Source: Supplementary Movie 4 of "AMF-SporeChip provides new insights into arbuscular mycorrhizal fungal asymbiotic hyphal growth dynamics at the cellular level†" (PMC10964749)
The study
The authors built a transparent PDMS microfluidic device that traps spores of arbuscular mycorrhizal fungi and confines their hyphae to a thin layer among micron-sized obstacles. They use time-lapse microscopy to follow spores and hyphae in the absence of a host plant.

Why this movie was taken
It is part of the description of how spores of different strains behave on the chip. It shows spores of Rhizophagus intraradices MUCL 49410 with attached hyphae, cut from root-organ cultures at least 3 months old and flushed into a device filled with liquid medium lacking sucrose. The open, Pac-Man-shaped outlines are device obstacles. Imaging is phase contrast, with no dye or fluorescent marker; grey levels reflect optical differences only. Single panel, one frame every 20 min for 23 h 20 min (71 frames). The clock is hh:mm:ss. Scale bar 100 µm.

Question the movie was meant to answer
How do the spores and the hyphae attached to them look over about a day in the device, and what, if anything, changes, when and where?

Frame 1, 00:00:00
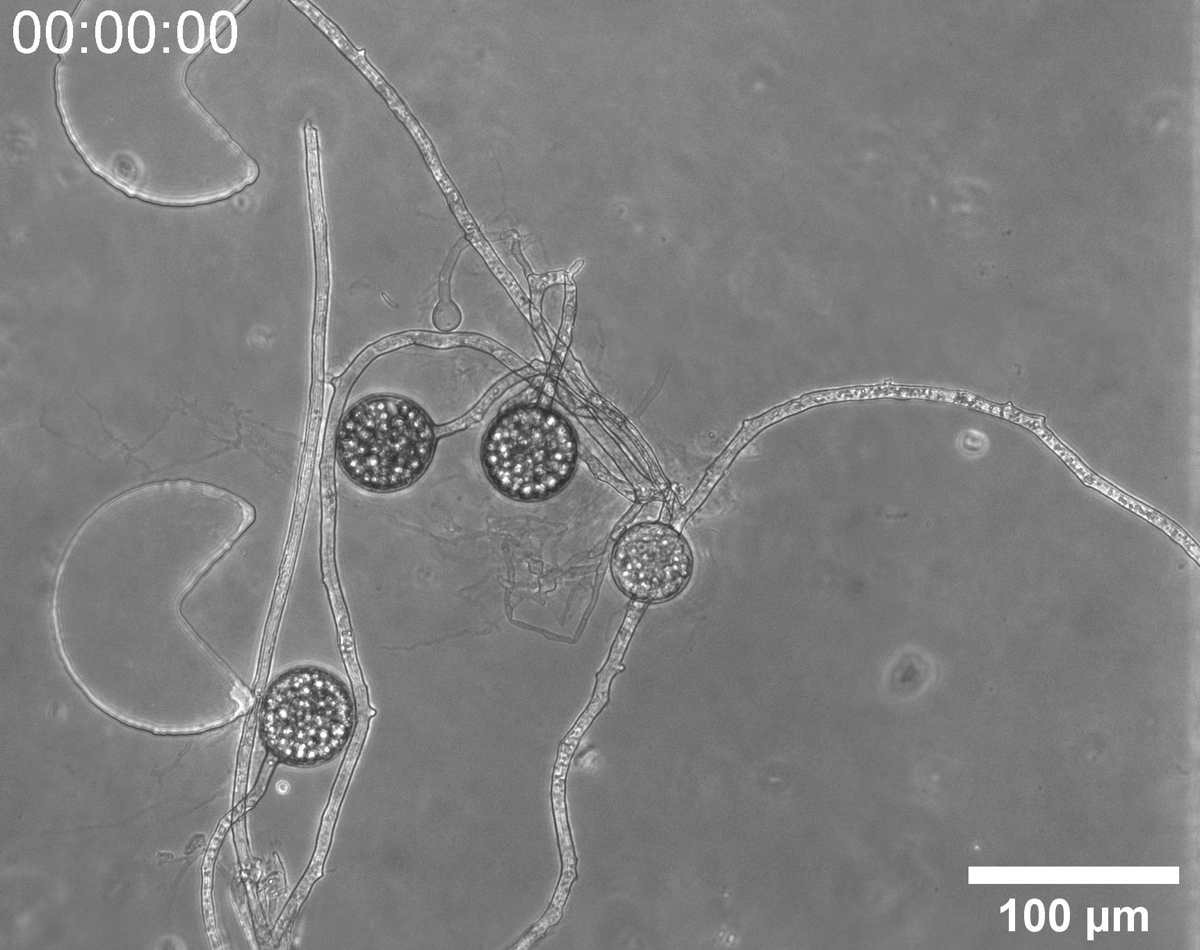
These are spores of an arbuscular mycorrhizal fungus on pieces of the mycelium that made them. The hyphae are coenocytic: many nuclei share one cytoplasm, normally with few cross-walls, and streaming carries lipid, nuclei and organelles along them. The fungus depends on its host for fatty acids and sugar, and each spore stores the host's carbon mainly as triacylglycerol. On germination a spore spends this reserve on a short-lived search for a root, and in *Rhizophagus* the germ tube often emerges through the subtending hypha. With no root and no sucrose, the experiment asks what stored reserves and severed hyphae can still do.

At the start, three spores about 45 µm wide are packed with refractile globules, most likely lipid droplets, inside a distinct dark wall. A fourth is smaller and paler with finer contents; it may be immature or partly depleted. Subtending hyphae are clear on at least two spores. The roughly 7 µm trunk hyphae hold granular cytoplasm in some stretches and look emptier in others, and one ends bluntly, probably at a cut. Thin, faint branched hyphae nearby look empty, probably old absorbing branches. A small bulb on a side hypha may be an arrested young spore. I see no clear germ tube; one still frame cannot show whether cytoplasm is streaming.

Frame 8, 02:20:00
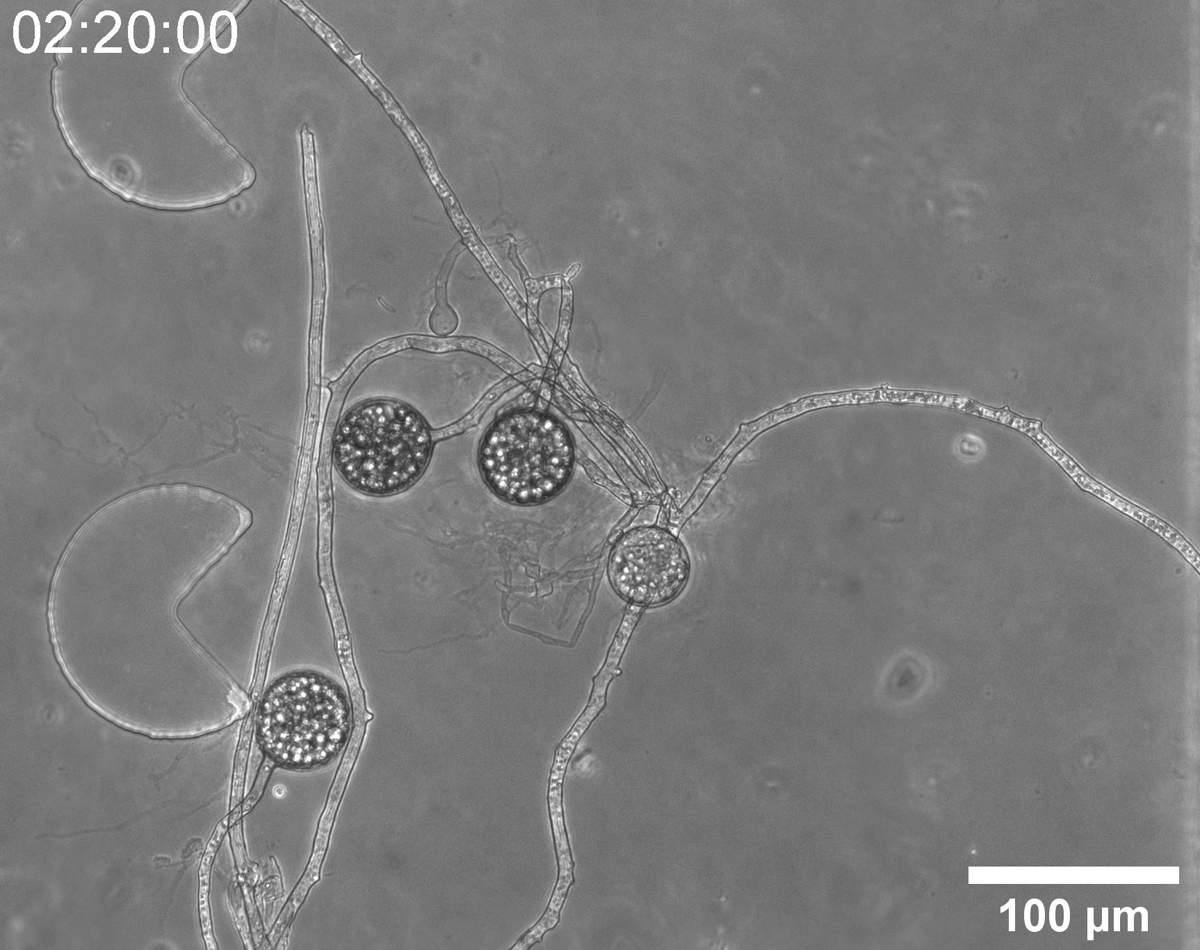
One hypha is already moving its contents, although nothing grows over these 140 minutes. In the granular hypha that arches away from the paler spore, the whole granular mass, dark clump included, creeps about 6–8 µm away from the spore cluster, roughly 3 µm per hour. The granules keep their order as they go, so this is slow bulk flow rather than jostling. Streaming in other AM fungi runs at micrometres per second (PMC11882455), about a thousand times faster, so a small pressure difference or leak may be drawing the fluid along; active transport is not excluded. The upper trunk, the hypha beside the first of the paired spores and the blunt-ended hypha hold their contents nearly still, which suggests that the arching hypha belongs to a separate cytoplasmic compartment.

No germ tube appears, the blunt end does not regrow and the small bulb does not enlarge. In the first spore of the pair the larger globules keep their places, while finer contents and those in its subtending hypha shift between frames, as droplets would in fluid cytoplasm. The other two dense spores barely change inside. No spore shows clear loss of its presumed lipid.

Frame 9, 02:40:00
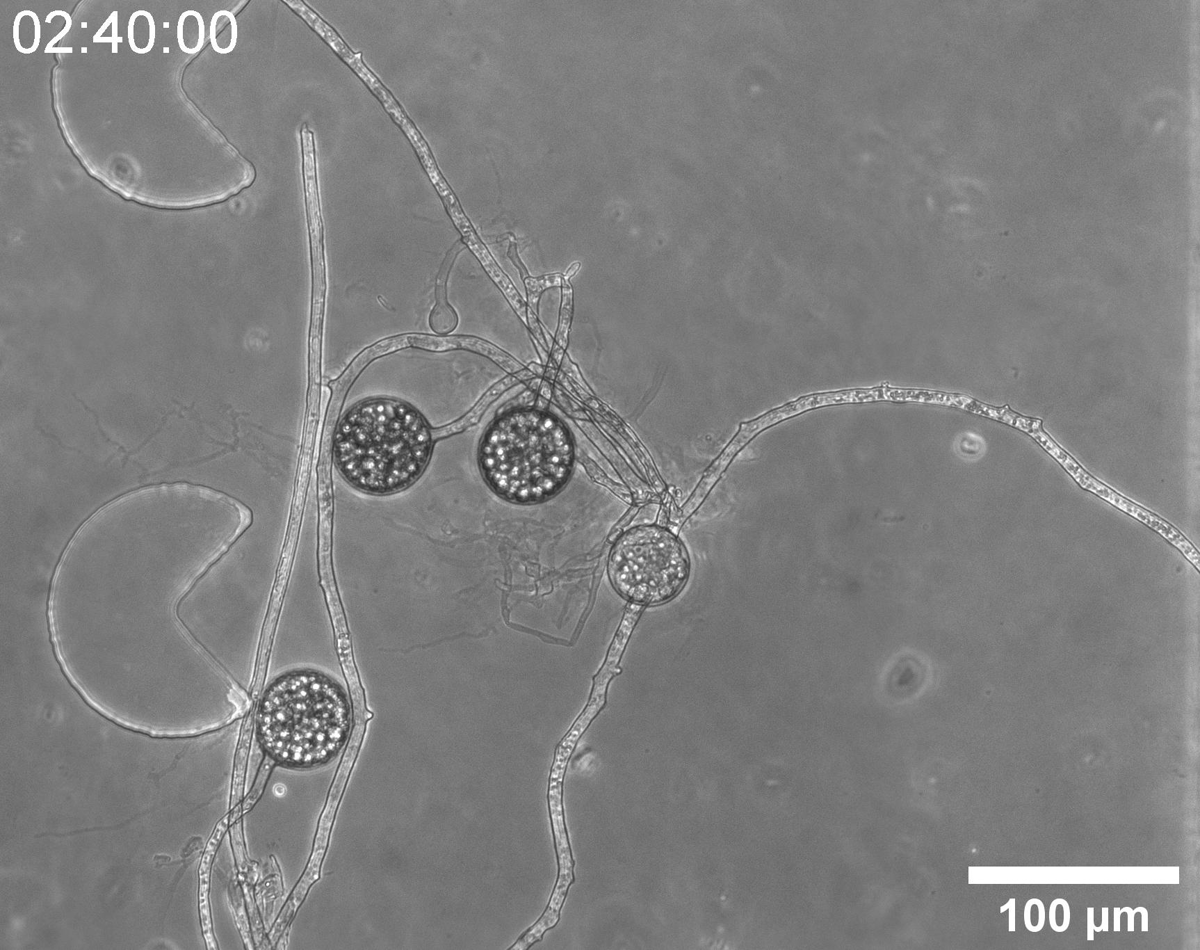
The arching hypha keeps pushing its granules outward: in these 20 minutes the whole mass, with its darkest clump, advances a further 1.5–2 µm, in the same direction and order as before. A few micrometres looks like rest between two neighbouring frames, but steps that always add up in one direction are transport. The stubs along the wall of this hypha stay put, so it is the contents that move and not the hypha. These stubs are probably bases of lost or aborted side branches.

The fungus shows no outward growth: no germ tube appears, the cut hyphal end does not extend and the stubs do not lengthen. The flow is therefore not visibly feeding a tip in this field, although the hypha continues out of view, where a growing tip or a cut end could be drawing it.

In the first spore of the pair, the larger globules again hold their arrangement, so there is no sign that the presumed lipid store is being drawn down. Slow flow shows that the arching hypha's contents are fluid and under some driving force; it does not by itself prove that they are metabolically active.

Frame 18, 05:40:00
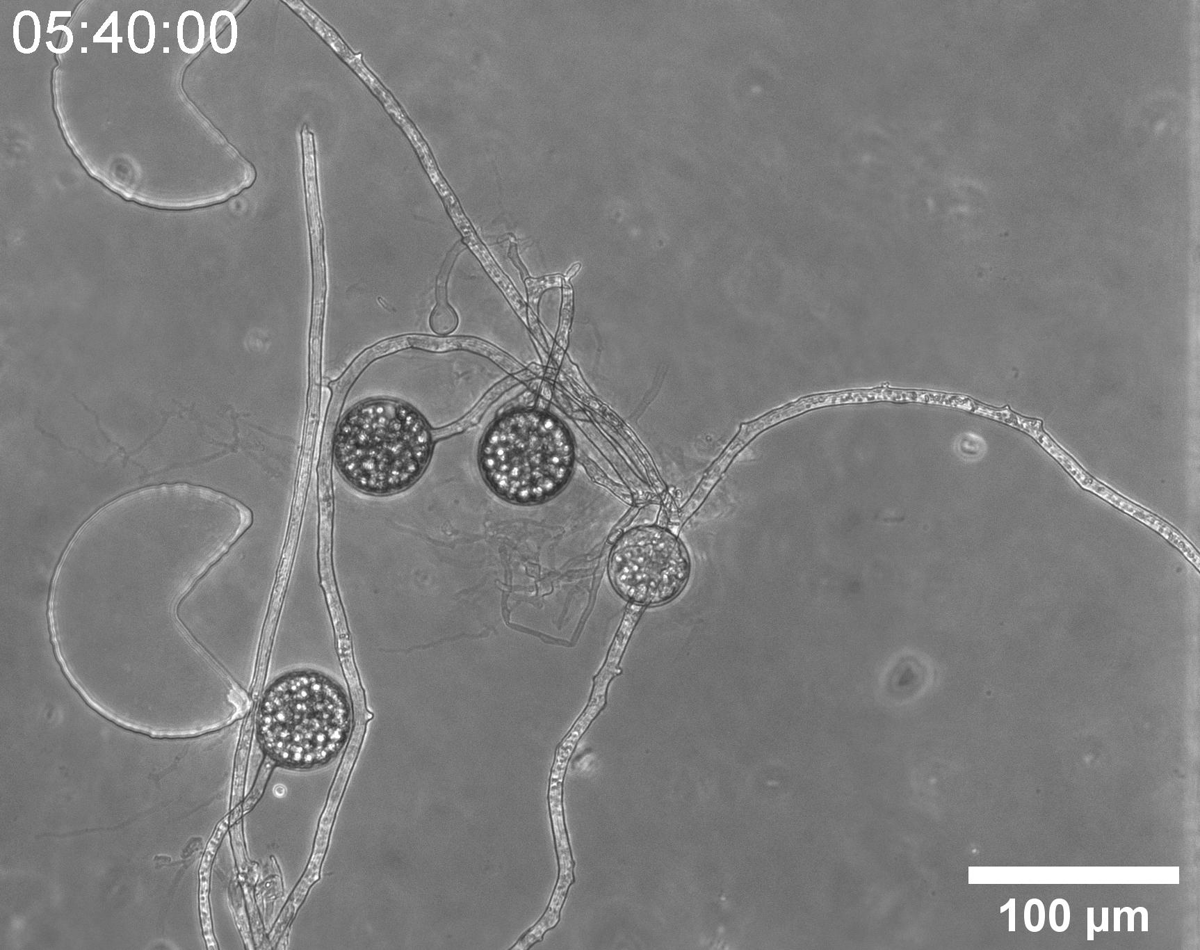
The outward flow in the arching hypha speeds up: over these three hours its granules travel about 15–17 µm, a little over 5 µm per hour, and the dark clump moves past the first of the side stubs ahead of it. Near the paler spore a granule-poor stretch begins to open behind the departing mass. Fluid must be replacing what leaves, but it brings few large granules with it, so the hypha is slowly clearing from that point outward.

The mycelium makes no visible growth: no germ tube emerges from a spore or subtending hypha, the cut end does not extend, and the stubs do not lengthen. This delay is not evidence of death, since AM fungal spores commonly take days to germinate.

In the first spore of the pair, many larger globules keep their places, but several change in brightness or outline, and a smooth pale patch under the wall widens slightly, to about 5 µm. It may be a vacuole or another large droplet. The spore keeps its size and dense filling, so there is no visible sign of reserve use.

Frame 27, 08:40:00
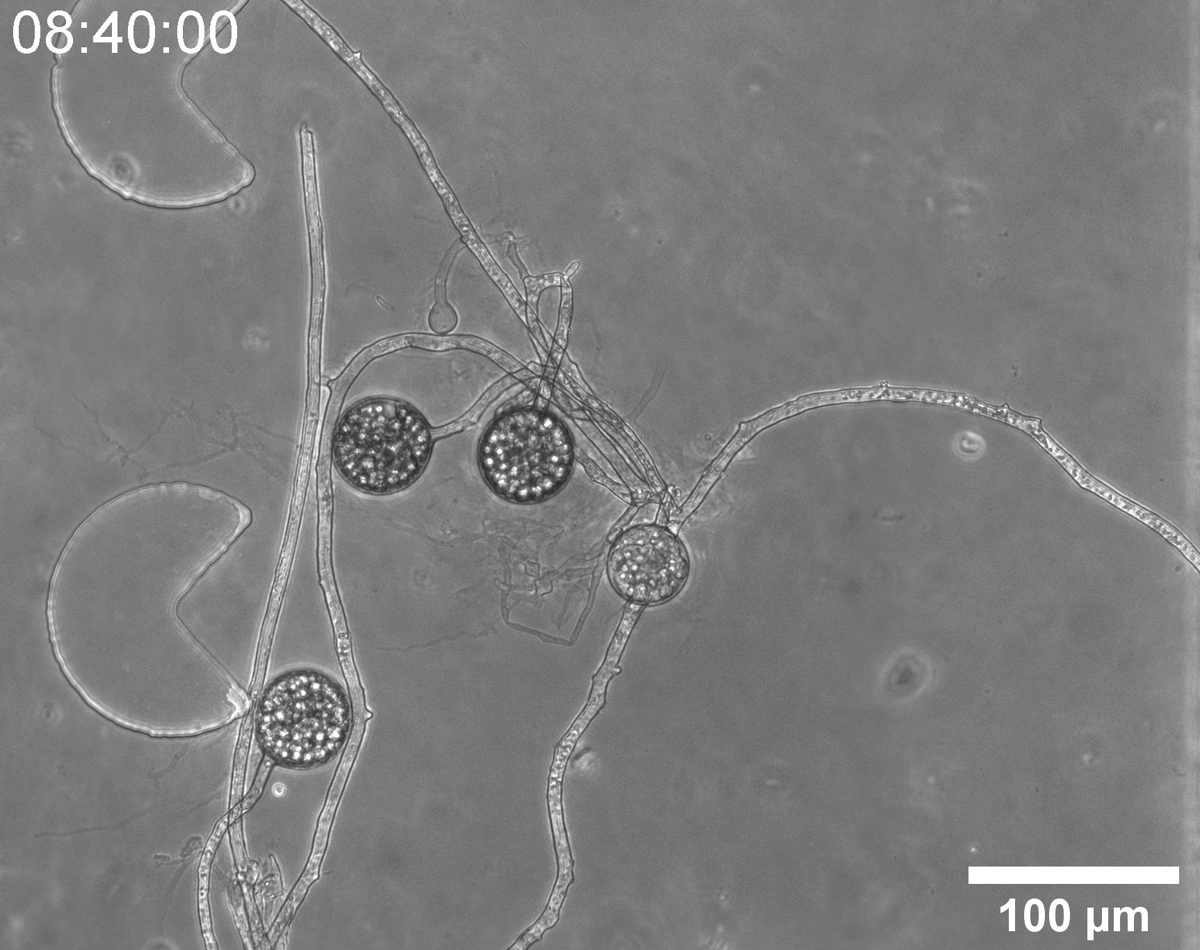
The arching hypha goes on exporting its granular contents outward at roughly 5–7 µm per hour, and the dark clump now passes the second side stub. The granule-poor stretch behind the moving mass lengthens to about 25 µm and shows only faint strands. Cytoplasmic retraction in AM fungi also clears hyphae, usually with a septum sealing off the empty part (PMC12712441); no septum is visible here, so bulk flow along an open tube fits better.

No growth accompanies this. No spore or subtending hypha puts out a germ tube, the cut end does not regrow, and the small bulb on the side hypha neither swells nor fills.

In the first spore of the pair, the globules hold their places more firmly than in the first hours and its fine contents shift less between frames. The smooth pale patch under the wall persists and widens slightly, to a little over 5 µm, which favours a real compartment such as a vacuole or large droplet. The dark clump in the hypha beside this spore stays in place, so flow remains confined to the arching hypha. Quiescence and loss of viability remain indistinguishable in the spores.

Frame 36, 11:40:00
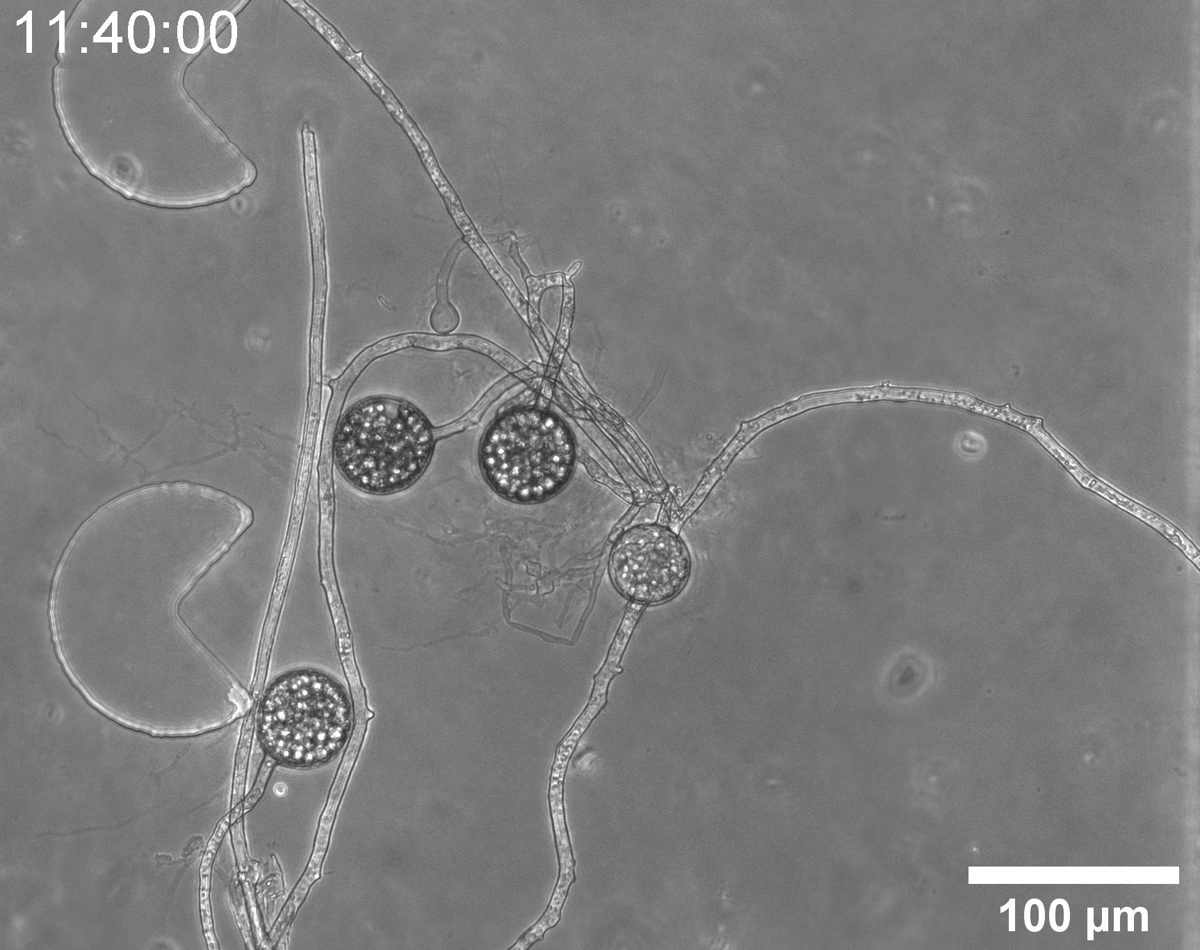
Nearly half a day in, the arching hypha is visibly running out of granules near the spores. The mass has moved another 15–22 µm outward, making about 60 µm since the start. Behind it lies a nearly clear stretch with fine lengthwise strands, and farther out the granules are thinning too. This is real displacement, since the hypha's walls and stubs stay sharp and fixed. Close to the paler spore, coarser granules now appear, perhaps material arriving from the spore cluster.

The rest of the mycelium stays at rest. No spore or subtending hypha produces a germ tube, and both the cut end and the arrested bulb are unchanged, so without a host or sugar supply the fungus is not visibly spending its reserves on new growth.

The first spore of the pair keeps its size, dense filling and overall globule pattern for most of the interval. Its pale compartment hardly widens. Between 11:20 and 11:40, however, its fine contents start to shift again after hours of near-stillness, although nothing in the neighbouring spores changes. The dark clump in the hypha beside it stays put.

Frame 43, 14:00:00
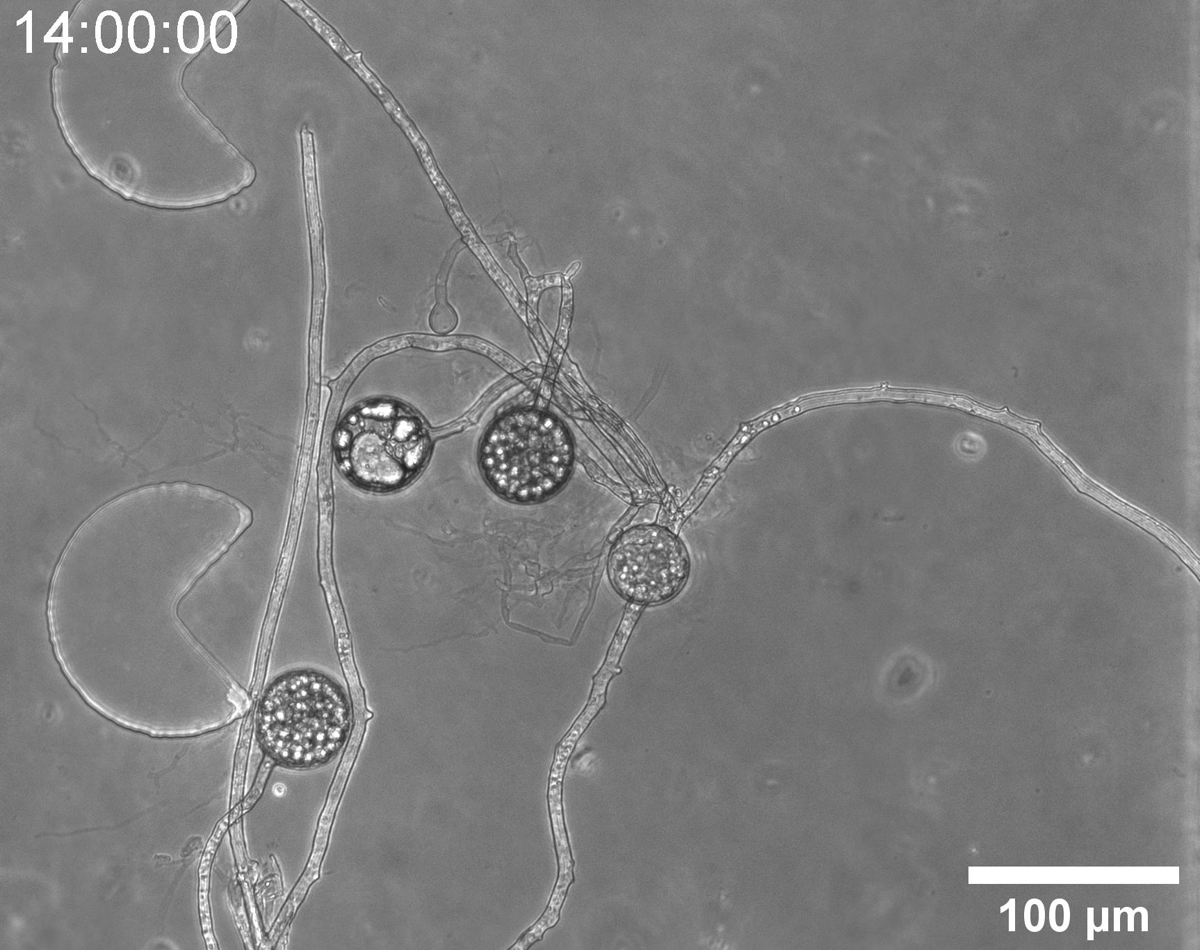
The first spore of the pair ejects material into its subtending hypha and then loses its internal order. Flow in the arching hypha quickens first: by 12:00 its granules no longer keep their places from one frame to the next. At 12:20 bright, elongated slugs, most likely lipid, fill the subtending hypha close to the spore. They crowd it until 13:00, when droplets also dot the trunk bundle and a slug reaches the base of the arching hypha; by 13:20 a train of droplets extends about 100 µm along it. The order of arrival traces one route out of the spore. Meanwhile the pale compartment under the wall widens from about 6 to 10 µm, as though fluid were taking the place of what leaves.

By 13:40 the pale compartment has gone, the globules are rearranged and the subtending hypha has cleared. All motion in the arching hypha stops, stranding some droplets near its base and leaving its outer part smooth. By 14:00 the globules have given way to a few large refractile masses around one big, grainy body, which could be lipid or a swollen vacuole.

The other spores keep their globules, so neither focus nor a chip-wide shock explains this. The wall stays round and nearly full-sized, with no germ tube or burst. Flow that stops just as the droplets fuse suggests pressure loss and membrane failure, probably death, rather than controlled export for growth.

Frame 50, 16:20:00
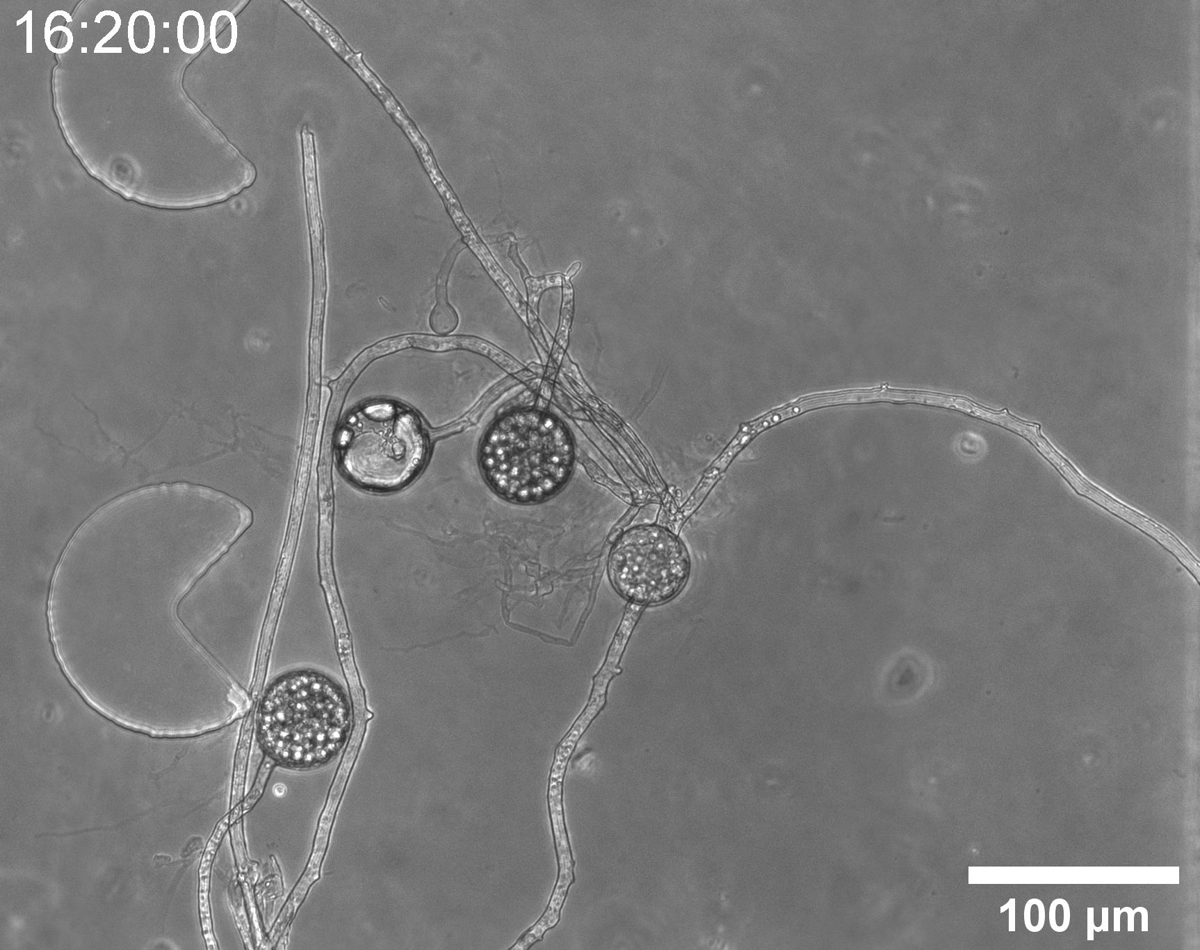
The collapsed spore carries its coalescence further. Between 14:00 and 14:20 the refractile mass beside its lower wall joins the big body, and the mass nearest the subtending hypha follows more gradually. By 16:20 one smooth body curves around most of the wall, leaving a few separate droplets and a small knot of fine material, probably displaced cytoplasm or membrane. Fast merging followed by slow smoothing is what oil would do as it reduces its surface, so the big body now looks more like lipid than the swollen vacuole I allowed for earlier.

In living cells, a phospholipid and protein coat keeps lipid droplets apart; its failure here, with no return to small droplets, strengthens the case for death. The spore still looks largely oil-filled, which argues against wholesale export, and droplets in the arching hypha stay put. The wall keeps its size, neighbouring spores keep discrete globules, and no germ tube appears, so the collapse remains confined to this spore.

